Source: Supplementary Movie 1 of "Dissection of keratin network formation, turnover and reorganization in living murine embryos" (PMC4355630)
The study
The authors made a knock-in mouse in which keratin 8, an epithelial intermediate filament protein, carries a yellow fluorescent protein (YFP) tag at its own gene locus. They use it to follow keratin networks in living cells, tissues and early embryos.

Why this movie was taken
It tests the tagged protein in living material derived from the targeted mouse embryonic stem cells, before mice were made. The sample is one embryoid body from stem cell clone 72, which carries a Krt8-YFPneo allele. It was grown without feeder cells or the factor LIF, then transferred to a gelatin-coated glass-bottom dish, to which it can attach. Single panel, YFP fluorescence only, apparently in inverted grey scale (darker means more keratin 8-YFP); cells without keratin 8-YFP are not labelled. One image every 15 min, printed clock 00:00 to 06:00 h; the file has about 25 distinct images, so each is repeated over several frames. Scale bar 50 µm.

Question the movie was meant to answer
Where in a living embryoid body is keratin 8-YFP found, and how do the labelled cells and their keratin change, if at all, over several hours?

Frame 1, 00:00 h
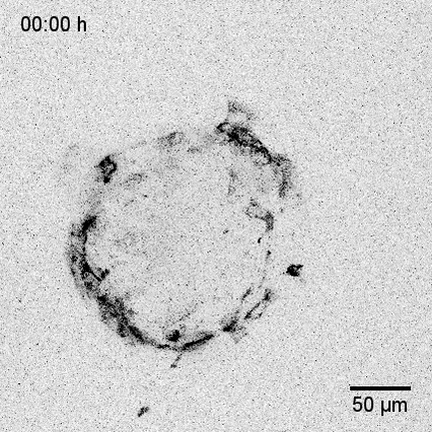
An embryoid body is a ball of embryonic stem cells that begins to differentiate once LIF, which helps hold them pluripotent, is withdrawn. In other embryoid bodies, the outer cells become a polarised, primitive endoderm-like epithelium around a less differentiated core (PMC3994041). In mouse embryos, keratin 8 is undetectable in primitive endoderm and appears later in the visceral endoderm derived from it (PMC9751397), so labelled cells here may have passed that first endoderm state, unless culture changes the timing. Keratin 8 cannot form filaments alone; it pairs with a type I partner, usually keratin 18 or 19, in networks that are mechanically tough yet constantly remodelled. Because the YFP sits at the gene's own locus, signal reports both which cells express keratin 8 and where the protein goes. The experiment asks whether the tagged protein behaves normally in living cells, and whether these cells or networks change over six hours.

At the start, keratin 8-YFP is concentrated in a discontinuous shell about 170–180 µm across, consistent with an epithelial surface layer. Some labelled cells are flattened along the rim, and a few have mesh-like or outlined signal, suggesting filament networks, though single filaments are not resolved. The core carries only a faint haze, so its cells probably have little or no keratin 8, although signal loss with depth could contribute. Gaps in the shell suggest patchy differentiation or cells outside the focal plane. Two small labelled bodies lie apart from the shell, possibly detached cells or fragments.

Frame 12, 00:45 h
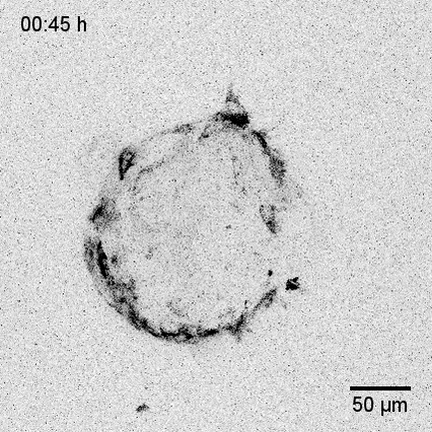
The surface layer is mobile: within 45 minutes its keratin 8-positive cells shift and change shape while the core stays nearly unlabelled. The flank facing away from the nearer detached body moves inward by about 12–14 µm, mostly in the first half hour, while the flank facing that body barely moves. The body narrows but also lengthens toward its protruding end, so its area in this plane hardly changes. The more distant detached body stays in place to within about 3 µm, which argues against stage drift. The constant area favours a change of shape with some sideways movement over compaction; uneven cell tension, traction on the dish, rolling of a loosely attached body or a change in the optical section could each contribute.

Along the displaced flank, a short gap opens between a labelled cell and the strip below it, whereas the rest of that strip remains a nearly continuous band. The protruding cell changes from a broad, faint mesh to a tapered, outward point, and a thin process on another side disappears, perhaps by retraction. Keratin probably follows these shape changes as its network bends and remodels, but 15-minute sampling cannot separate filament turnover from cells carrying existing networks along.

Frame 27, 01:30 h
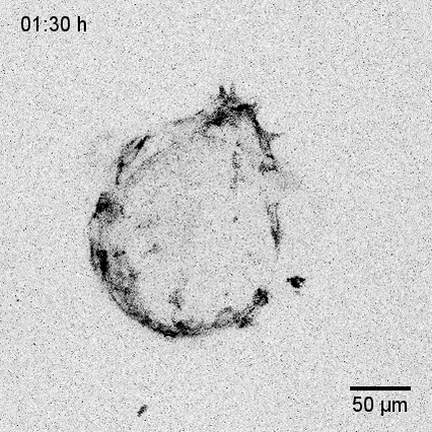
Individual surface cells are now changing shape more than the embryoid body as a whole. Two keratin 8-positive cells on opposite flanks lengthen along the rim. On the flank that had moved inward, one goes from a compact loop of about 25 µm to a spindle of nearly 50 µm. On the flank facing the nearer detached body, an isolated cell becomes a thin, tapered strand. Their signal stretches with them, so keratin probably realigns along the long axis as they spread or are pulled by neighbours, though turning in the optical section could mimic some of this.

Near the pointed end, a separate oval patch lengthens and joins the adjoining labelled band, and a side spike appears and persists. The point itself then broadens, quickly, into several short spikes, suggesting protrusive activity. By contrast, the rim's free end near the detached body draws in by about 12 µm and becomes compact.

The flank that had moved inward shifts only about 2 µm more, and the area enclosed by the shell does not fall, so the earlier movement was brief and steady whole-body compaction remains unsupported. The core stays nearly unlabelled, with no clear sign of new keratin 8 expression.

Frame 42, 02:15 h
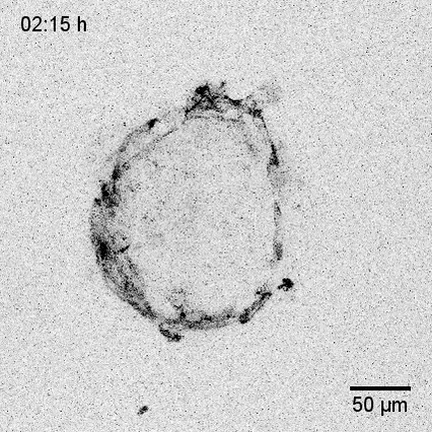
The surface layer is rearranging into a more continuous shell, its keratin 8-positive cells extending along the rim rather than the whole body shrinking. The spindle-shaped cell keeps lengthening toward the pointed end, while its other end meets its neighbour. The compact free rim end stretches into a strip about 35 µm long, and the nearby detached body comes closer, narrowing their gap from roughly 19 to 7 µm. That body is probably a living cell or one tethered to the shell, because the distant fragment stays put.

Beside the pointed end, a faint patch of keratin appears outside the shell by 01:45 h and persists, reaching roughly 15–20 µm from the rim. It is probably a flat cell or cell edge spreading outward, with little keratin yet in the focal plane.

The pointed end's main spikes are short-lived, and the side spike is lost early. This region shifts along the rim and opens into a triangular mesh with crossing strands, probably keratin bundles. The thin inner line already running beside the spindle cell now continues beneath this mesh, perhaps marking the surface cells' core-facing side, though a second layer or focal change is possible. Elsewhere, a labelled knob progressively projects as the adjacent rim draws inward. The core remains nearly unlabelled.

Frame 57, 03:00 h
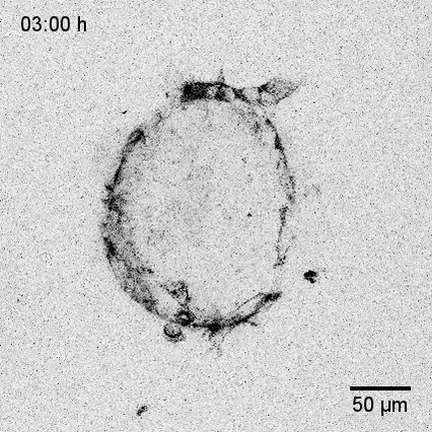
The embryoid body is shifting or rolling sideways as its surface cells keep remodelling: opposite flanks both move about 5 µm the same way while the distant fragment stays put, so this is not compaction. The nearby detached body moves about 20 µm in roughly that direction, and its gap to the shell reopens, so any tether is loose or lost.

The pointed end's triangular mesh flattens into a dense band, probably as its cells pull in and their keratin packs together. Beside it, the faint rounded patch becomes, mostly within the last 15 minutes, an outward-tapering cell filled with keratin mesh, suggesting protrusion or attachment. At the far end, the projecting knob rounds into a ring 15–20 µm across, consistent with peripheral keratin in a rounded cell; blebbing, division or death cannot be distinguished. Next to it, fine keratin rays begin to reach outward from the rim, an early sign of a second outward-spreading cell.

The spindle cell's tip draws back and the thin inner line fades, so the earlier trend toward a more continuous shell did not last. The core remains nearly unlabelled, although a labelled strand reaches inward from the rim near the ring, perhaps a second cell layer.

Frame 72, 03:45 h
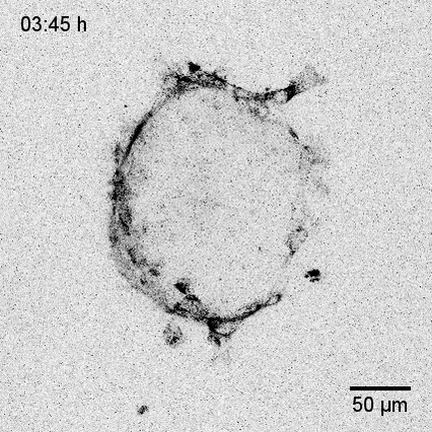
The surface layer is being pulled and spread unevenly: both flanks keep moving the same way, but the leading flank advances about 15–20 µm against about 7 µm for the trailing one, so the body widens and its area in this plane begins to grow. The leading flank's line of keratin 8 breaks into faint patches, and one strand there becomes a small loop. This could reflect cell spreading or turning out of focus.

On the trailing flank, the retracted spindle cell progressively reconnects with the pointed end, and its keratin forms a straight, dense bundle continuing into finer parallel strands. Such alignment suggests tension. The packed band at the pointed end loosens back into a mesh, so packing was reversible. Beside it, the tapered cell's tip moves about 20 µm outward, still joined to the shell by a keratin bridge. The flank beside it advances as far, so the cell may simply be carried.

The ring cell loses contact with the rim because the rim withdraws about 8 µm while the cell stays within about 3 µm of its place; it was probably already stuck to the dish and is left behind. It becomes patchy, and no paired daughters are seen. Nearby, the keratin rays lengthen into a faint, two-footed fan. The core stays nearly unlabelled.

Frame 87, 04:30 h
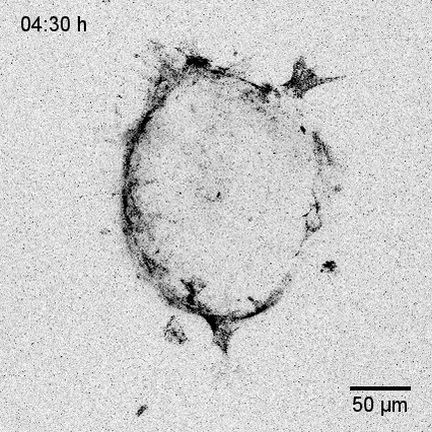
Cells at the surface are reaching outward, as expected of an embryoid body able to attach to gelatin. The tapered cell draws its broad, faint fan into a compact star with several points. One process lengthens steadily away from the shell, and the rear bridge narrows until it almost breaks. This is active protrusion, but the tip gains only about 10 µm, little if any more than the flank beside it, so crawling away from the shell is not shown. The cell's keratin mesh persists as its shape changes.

On the rim near the ring cell, the spreading cell's fan narrows into a long, thin keratin thread by 04:15 h. Within the last 15 minutes the thread gives way to a dense wedge nearer the rim, yet a faint patch remains where its tip had been. The cell may therefore still be extended. In other epithelial cells, assembled keratin travels from the cell edge toward the nucleus (PMC4379186), so keratin may be drawing back inside it; partial retraction is also possible. The pointed end's brief spike likewise collapses into a dense patch.

The leading flank still outpaces the trailing one slightly, and the body's area in this plane grows by about 7%, consistent with spreading on the dish or a shift in the optical section. The trailing flank's patches condense into a nearly continuous line, while strands reappear on the leading flank, so its earlier fading was not lasting loss. A small, weak core patch appears and persists; late keratin expression or a focal change could explain it.

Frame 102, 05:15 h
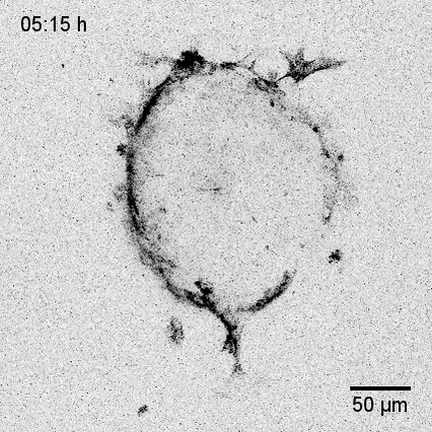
Surface cells are reaching outward repeatedly while the layer rearranges around them. The wedge-shaped cell lengthens throughout: its dense keratin reaches about 35 µm from the shell's inner edge at 04:30 h, 43 µm at 05:00 h, then about 55 µm as a thin, forked strand. The faint patch ahead of it is present in every image and moves outward by about 15 µm, so the cell kept its outward reach and its dense keratin probably extends into a front that was already there. Its keratin stays continuous with the trailing rim but a gap opens to the strip on its other side, so the cell may be pulling out of the layer or losing that contact.

The star cell loses its visible keratin bridge, splits into two lobes, then flattens with a broadened outer process and a thin, straight rear strand back to the shell, suggesting tension. Its tip advances only about 5 µm while the leading flank gains about 15 µm, so the shell is catching up and the cell is not crawling away.

Mesh beside the pointed end condenses into a dense bundle, and small protrusions appear outside the trailing flank as well. On the leading flank, the loop disappears and a fainter, beaded line reaches toward the star cell's base, while the gap to the lower strip widens from about 26 to 45 µm as the body broadens. The core patch changes shape without growing, so it gives no sign of spreading keratin expression.

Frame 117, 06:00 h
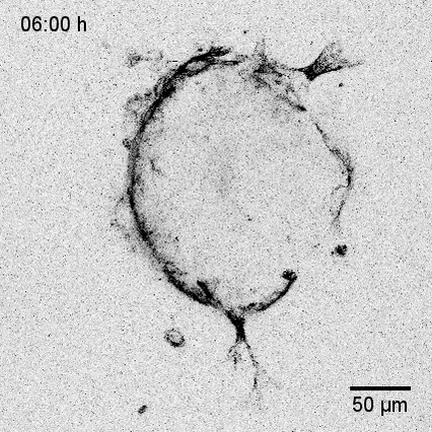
The surface cells end the movie still reaching outward from a body that keeps broadening, which suggests spreading on the dish by a layer that is tightly joined on one side and open on another. The wedge-derived cell divides its extension into two branches; the longer gains about 15 µm as keratin packs into a thick stalk at its base. The gap between this cell and the lower strip closes early, so the contact loss I suggested was temporary at most. The shell does not reseal on the leading flank, however: a keratin-free stretch of nearly 50 µm remains there, and the strip's free end rounds up into a dense knob.

The star cell's tip advances about 15 µm, its keratin fanning forward from a dense node with a taut rear strand. The bulk of its keratin moves only about 7 µm and the adjacent flank also advances, so protrusion is better supported than crawling.

The trailing flank, now a dense and nearly unbroken band, also puts out faint fans; the largest, at 05:45 h, is largely gone by 06:00 h. At the pointed end, the dense patch progressively flattens along the rim, then opens into two strands around an unlabelled oval, possibly a nucleus. The left-behind ring cell regains its peripheral keratin, which argues against disintegration.

The core patch fades to a diffuse haze, so lasting keratin induction there is unsupported. Over six hours, labelled keratin remains mainly at the surface, repeatedly reorganizing with cell shape.

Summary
Keratin 8 pairs with a type I partner to build a tough but remodelable network, and the YFP at its own locus reports which cells make it. Labelled cells form a patchy surface layer around a nearly unlabelled core. The authors' legend calls this layer primitive endoderm; in embryos keratin 8 appears later, in visceral endoderm (PMC9751397), and no lineage marker is shown here. From 00:00 to 01:30 h one flank shifts inward without loss of area, and cells lengthen or send out short spikes. The body moves sideways while the distant fragment stays put. From about 03:00 h it also broadens, its area in this plane ending roughly 25% larger. By 03:45 h a rounded ring cell is left behind as the rim withdraws. Two surface cells reach outward: one, faint at 01:45 h, is star-shaped by 04:30 h and ends fanning forward from a dense node; the other starts as fine rays at 03:00 h and ends as a branched extension at 06:00 h. The trailing flank becomes a nearly continuous line, while a gap of nearly 50 µm remains on the leading flank. Probably adhesion and contractility drive these changes, while keratin reorganizes within the deforming cells.

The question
Partly answered. Location is fairly clear: keratin 8-YFP is found mainly in surface cells, from 00:00 to 06:00 h, plus a few detached bodies. The core patch seen at 04:30 h fades to haze by 06:00 h, so lasting core expression is unsupported; depth may hide weak signal. Change is clear too: cells stretch, round up, protrude and reconnect, and their keratin shifts between meshes, bundles and rings (compare 01:30, 03:00, 04:30 and 06:00 h). The mesh and strands support incorporation of the tagged protein into networks. Labelled signal in the plane rises by roughly 40%, but spreading into focus could explain that as well as new synthesis. The movie does not resolve filament assembly or turnover, or identify the cells. One embryoid body without an untagged control cannot prove normal function.

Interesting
1. Keratin packs into a stalk and a node behind forward-fanning or branching processes (06:00 h). In the branched cell, a faint front persists from 04:30 h while the dense keratin first draws back and then extends. Keratin may anchor protrusions or bear tension. The pattern is clear in two cells, but the mechanism is a guess. Cut the strands by laser to measure recoil, inhibit ROCK, and compare keratin-deficient cells.

2. The body ends roughly 60 µm from its starting position, and the nearby detached body travels about 40 µm in a similar direction. Unlabelled cells or matrix may bridge the gap, making the "detached" body part of the shell. The movement is clear; the linkage is moderately plausible. A membrane dye with three-dimensional imaging would test it, and labelled gelatin or traction imaging could separate crawling from rolling.

3. The ring cell moves less than 10 µm while the nearby rim withdraws about 30 µm, and it still has peripheral keratin at 06:00 h. It was probably stuck to the dish and left behind rather than expelled by dying; my confidence is moderate. No daughters appear in three hours, which argues against division. Test with a viability dye, a caspase reporter and a nuclear marker, then ask whether such cells spread later.

